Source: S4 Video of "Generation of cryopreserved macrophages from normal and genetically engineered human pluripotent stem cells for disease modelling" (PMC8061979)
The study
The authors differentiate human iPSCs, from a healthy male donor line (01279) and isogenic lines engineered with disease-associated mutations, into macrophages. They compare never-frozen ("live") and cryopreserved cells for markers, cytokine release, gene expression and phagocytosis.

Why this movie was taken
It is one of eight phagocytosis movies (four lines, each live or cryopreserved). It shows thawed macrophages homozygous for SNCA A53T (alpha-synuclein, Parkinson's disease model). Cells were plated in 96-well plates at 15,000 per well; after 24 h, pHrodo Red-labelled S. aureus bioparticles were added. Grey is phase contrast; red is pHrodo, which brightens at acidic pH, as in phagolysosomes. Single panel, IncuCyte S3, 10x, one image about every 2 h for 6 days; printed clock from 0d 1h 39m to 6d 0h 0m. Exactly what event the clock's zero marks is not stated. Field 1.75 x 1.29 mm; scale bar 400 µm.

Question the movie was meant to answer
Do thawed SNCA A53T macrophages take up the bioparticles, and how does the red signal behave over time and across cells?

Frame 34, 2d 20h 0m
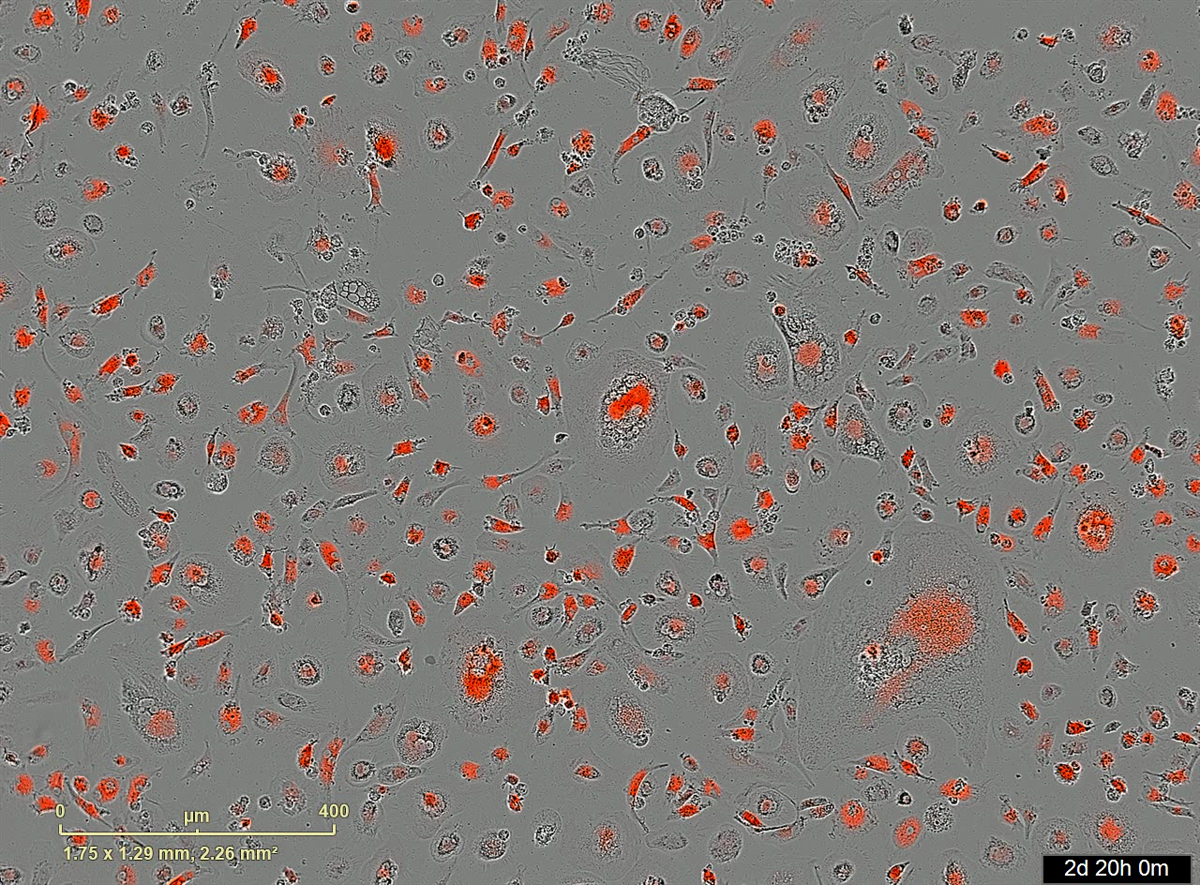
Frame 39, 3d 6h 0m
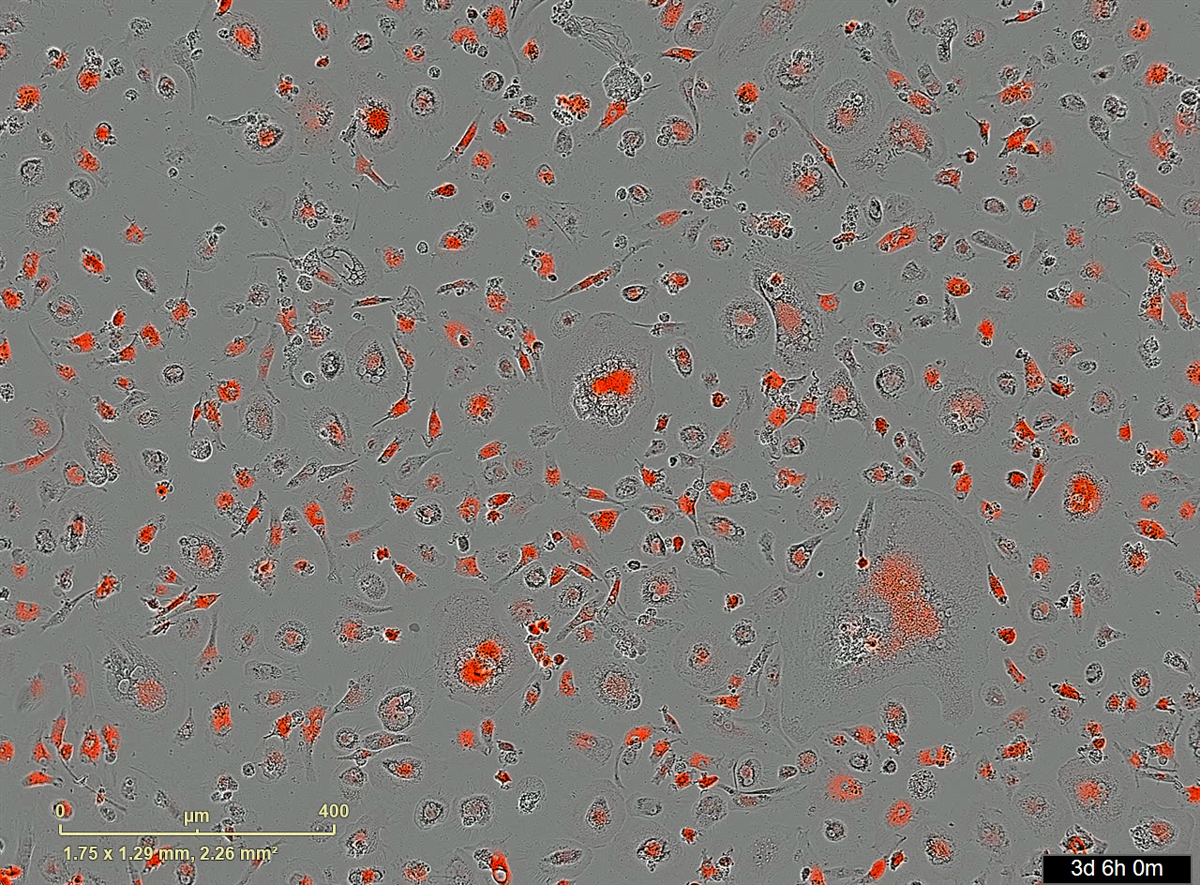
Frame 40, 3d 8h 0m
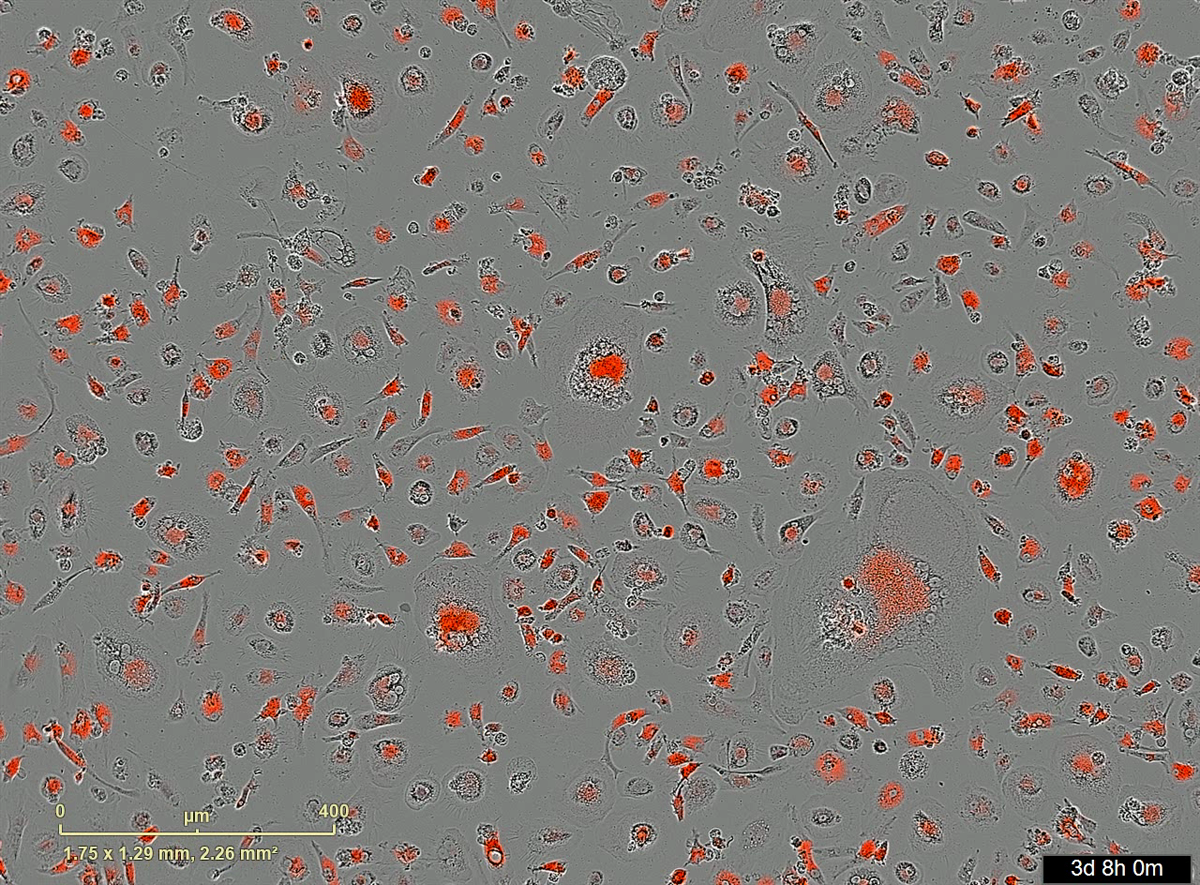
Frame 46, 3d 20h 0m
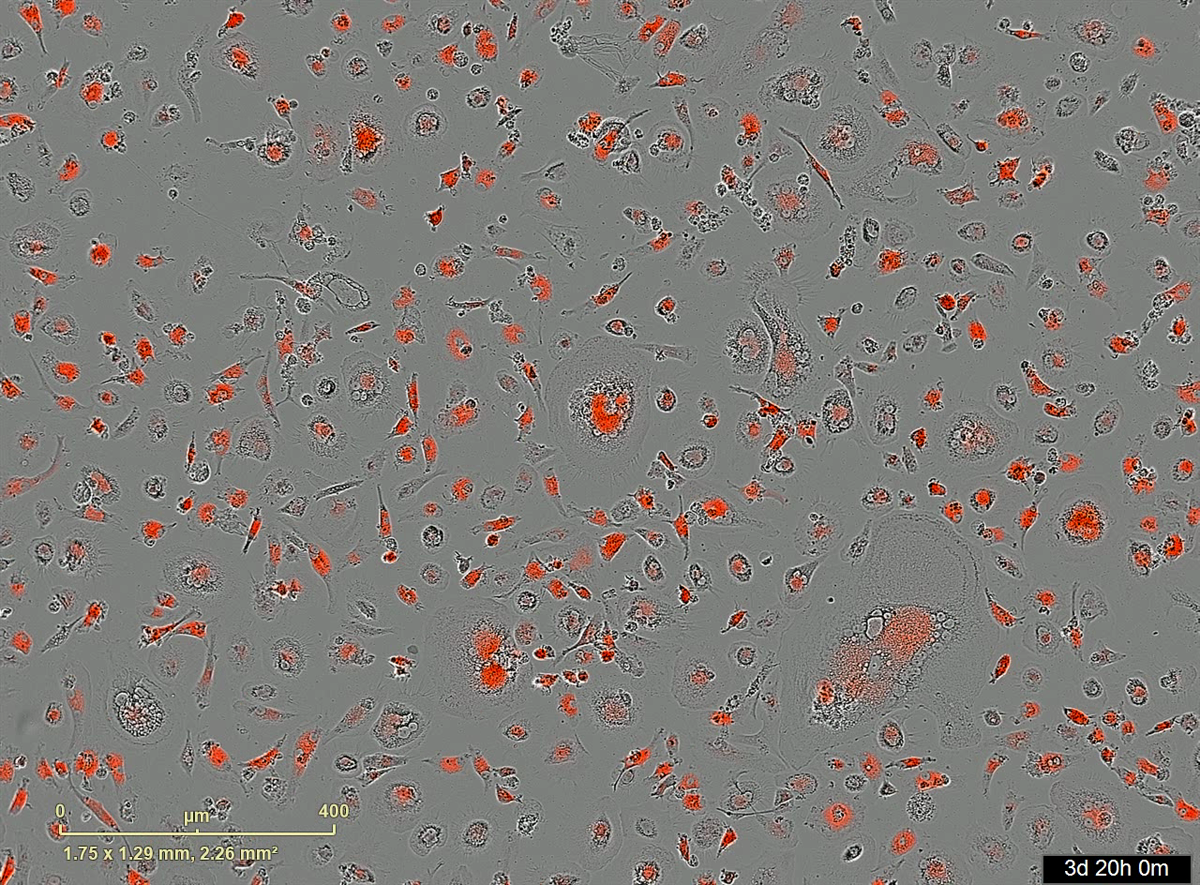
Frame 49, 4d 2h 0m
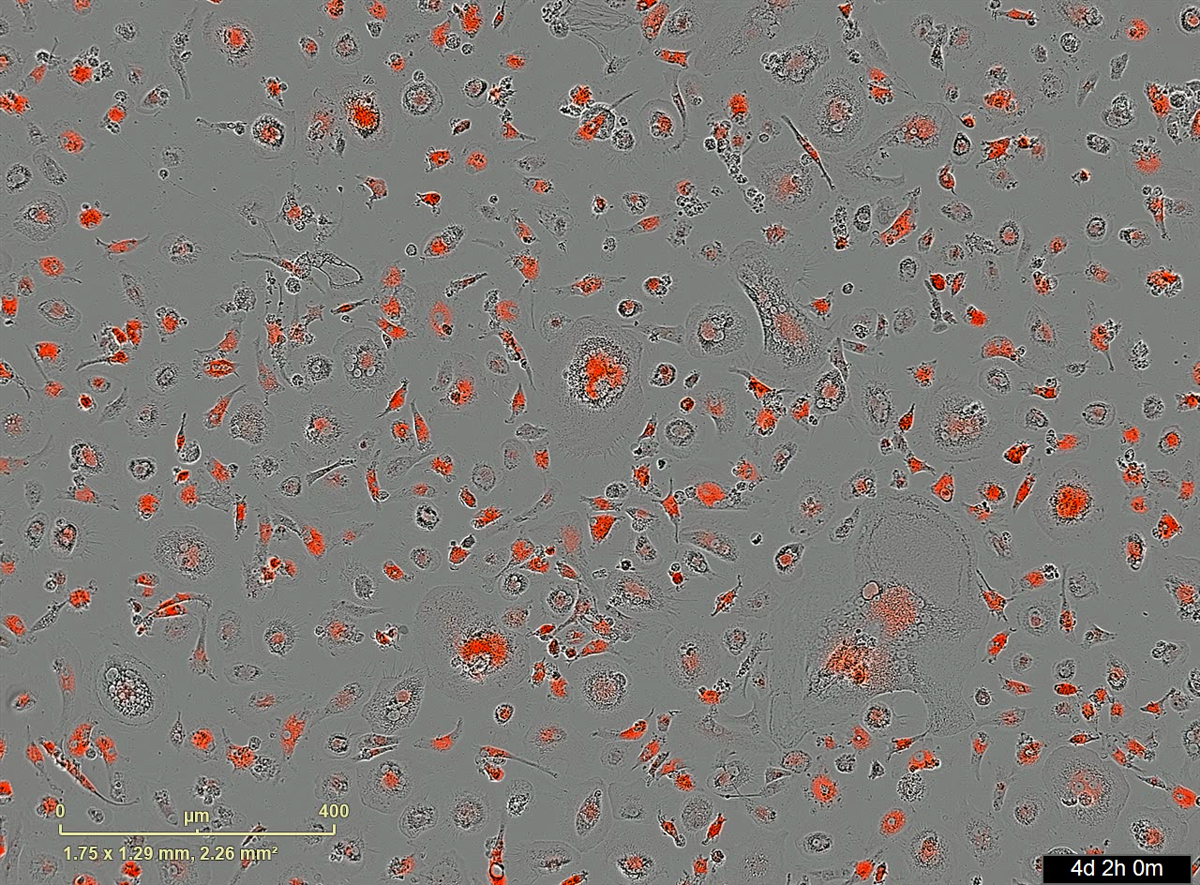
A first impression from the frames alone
The giant may be segregating and shedding a vacuole-rich, cargo-bearing domain that small macrophages then surround. Frames: vacuoles that lie among the giant's acidified load on day 1 form a compact, mostly pHrodo-poor group beside the pool by 2d 20h. That group lags behind when the pool contracts at 4d 4h to 4d 8h, is sharply outlined with its own bright pHrodo bodies by 5d, and sits at the sheet's lower edge at 6d with small loaded macrophages crowding it. Inference: three models fit: (a) an independent macrophage that rode on or in the giant for days; (b) an internalised cell (cell-in-cell) being released; (c) expulsion of an indigestible or vacuolated domain, like a large exopher, with possible uptake by neighbours. Because the vacuoles appear inside the giant from the first frame, (b) and (c) deserve a test even though (a) is simplest. No membrane or nuclear label decides.

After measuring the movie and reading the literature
Bubbly clump on giant: probably passenger, not shed
One bubbly clump on one giant macrophage is there from the first frame, moves around on it for six days, is joined by a red body that came from outside, and ends at the giant's rim without visibly leaving, so it is more likely a passenger than expelled waste, although no membrane label can prove it.

What cannot be settled comes first: this is one clump on one giant macrophage, in unlabelled phase contrast at 10x every two hours. A membrane and nuclear dye with z-stacks would decide between passenger and giant-cell domain, and none exists. No calls remained to add tests.

The first reader saw a vacuole-rich clump beside the giant's red pool and proposed that the giant segregates and sheds it. The clump is real and can be followed through all 73 frames after stage jumps are removed. It moves to the lower-left rim, 170 um net after frame 40, and small red macrophages touch it near the end.

The history gives little support to shedding. The clump is already compact in the first frames, when the giant holds several red pools, and it wanders between them. The giant's own clear vacuoles form a separate rim around its pool. The thin lamella still reaches beyond the clump at frames 62-70, and no detachment was seen. All three measured neighbours were red before contact. One then dimmed, one rose from 10.3k to 12.3k, and one read higher only while overlapping the clump. Uptake is therefore not shown, but without a positive control it is not excluded.

One event runs the other way. A dark-red body attached to a small cell outside the giant is drawn out on a thin tether at frames 38-39, is free at frame 40, and docks on the clump at frames 41-43, closing from 151 to 27 um. So one of the clump's two bright bodies came from outside. The other was present from the start and its origin is unknown.

I favour a passenger, a vacuolated macrophage or group of dead and vacuolated cells on or in the giant, at about 72%. Red-bearing bodies also sit on one giant each in two of four other movies, one wild type. Evidence against me: the clump's thresholded area falls from about 6300 to 3700 um2, its outline merges with diffuse red at frames 46-49, and the one other giant examined closely in this movie has a vacuole collar of its own. The giant's own retained domain stays at 21%, expulsion at 5%. A similar free-standing cell in S3 does not separate the models.

Fig 5 and S4 Fig plot whole-image red only; the text passages found do not describe the clump. The nearest paper opened, PMC6746390, shows tethered cargo transfer between labelled phagocytes. What remains new is a single possible example, which may be ordinary clearance of a dying cell.

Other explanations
(1) The giant's own vacuole-rich domain, kept and displaced: about 21%. For: the central giant has a refractile vacuole collar that rearranges and is not shed over the 16 frames viewed; overlap at f46-49. Against: this cluster is eccentric and moves between pools, while the giant has a separate rim of round clear vacuoles.
(2) Expulsion of a domain like a large exopher: about 5%. For: 170 um net move toward the rim after f40 and a smaller thresholded area; small rises in neighbours A and C. Against: 0 pinching or detachment events, lamella still beyond it, compact from f1.
(3) An internalised cell being released: about 1%. For: shifted to the rim. Against: no exit and no enclosing vacuole seen.
(4) Imaging artefact: about 1%. Present in all 73 frames after drift correction.

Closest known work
PMC6746390 (opened, passages) is the nearest paper read. It shows tethered transfer of phagocytosed fungal spores from live neutrophils to macrophages in zebrafish, with shuttling also by murine phagocytes in vitro, and cites earlier macrophage-to-macrophage exchange. Same: loaded cargo leaves one cell on a drawn-out tether. Differs: labelled cells and individual spores there; here 1 unlabelled event at 2 h spacing whose body may be a dying cell. Left as new: only that human iPSC macrophages may do something similar beside a giant, unproven.
By abstract only: PMC10820749, dying cells exchanged from Mueller glia to microglia; PMC10023159, worm exophers engulfed by the neighbouring cell, the shedding model; PMC4675895, giant cells taking up large targets. One search on macrophage cell-in-cell release gave no direct match.

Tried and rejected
Automatic cluster tracking lost it after about f49 by locking on giant texture; hand-seeded, locally refined positions were used. Tracking the red body by peak red jumped to the pool at f40-46; a red-times-dark snap around hand seeds was used. Pool position is noisy with two or more pools, so only a range is given. Neighbour uptake measured in 3 cells had no known uptake event as positive control, so it cannot exclude uptake. Two last requests (iPSC-macrophage heterogeneity search; reading PMC4675895) returned nothing as the call budget ended; no further test could be run for this revision.

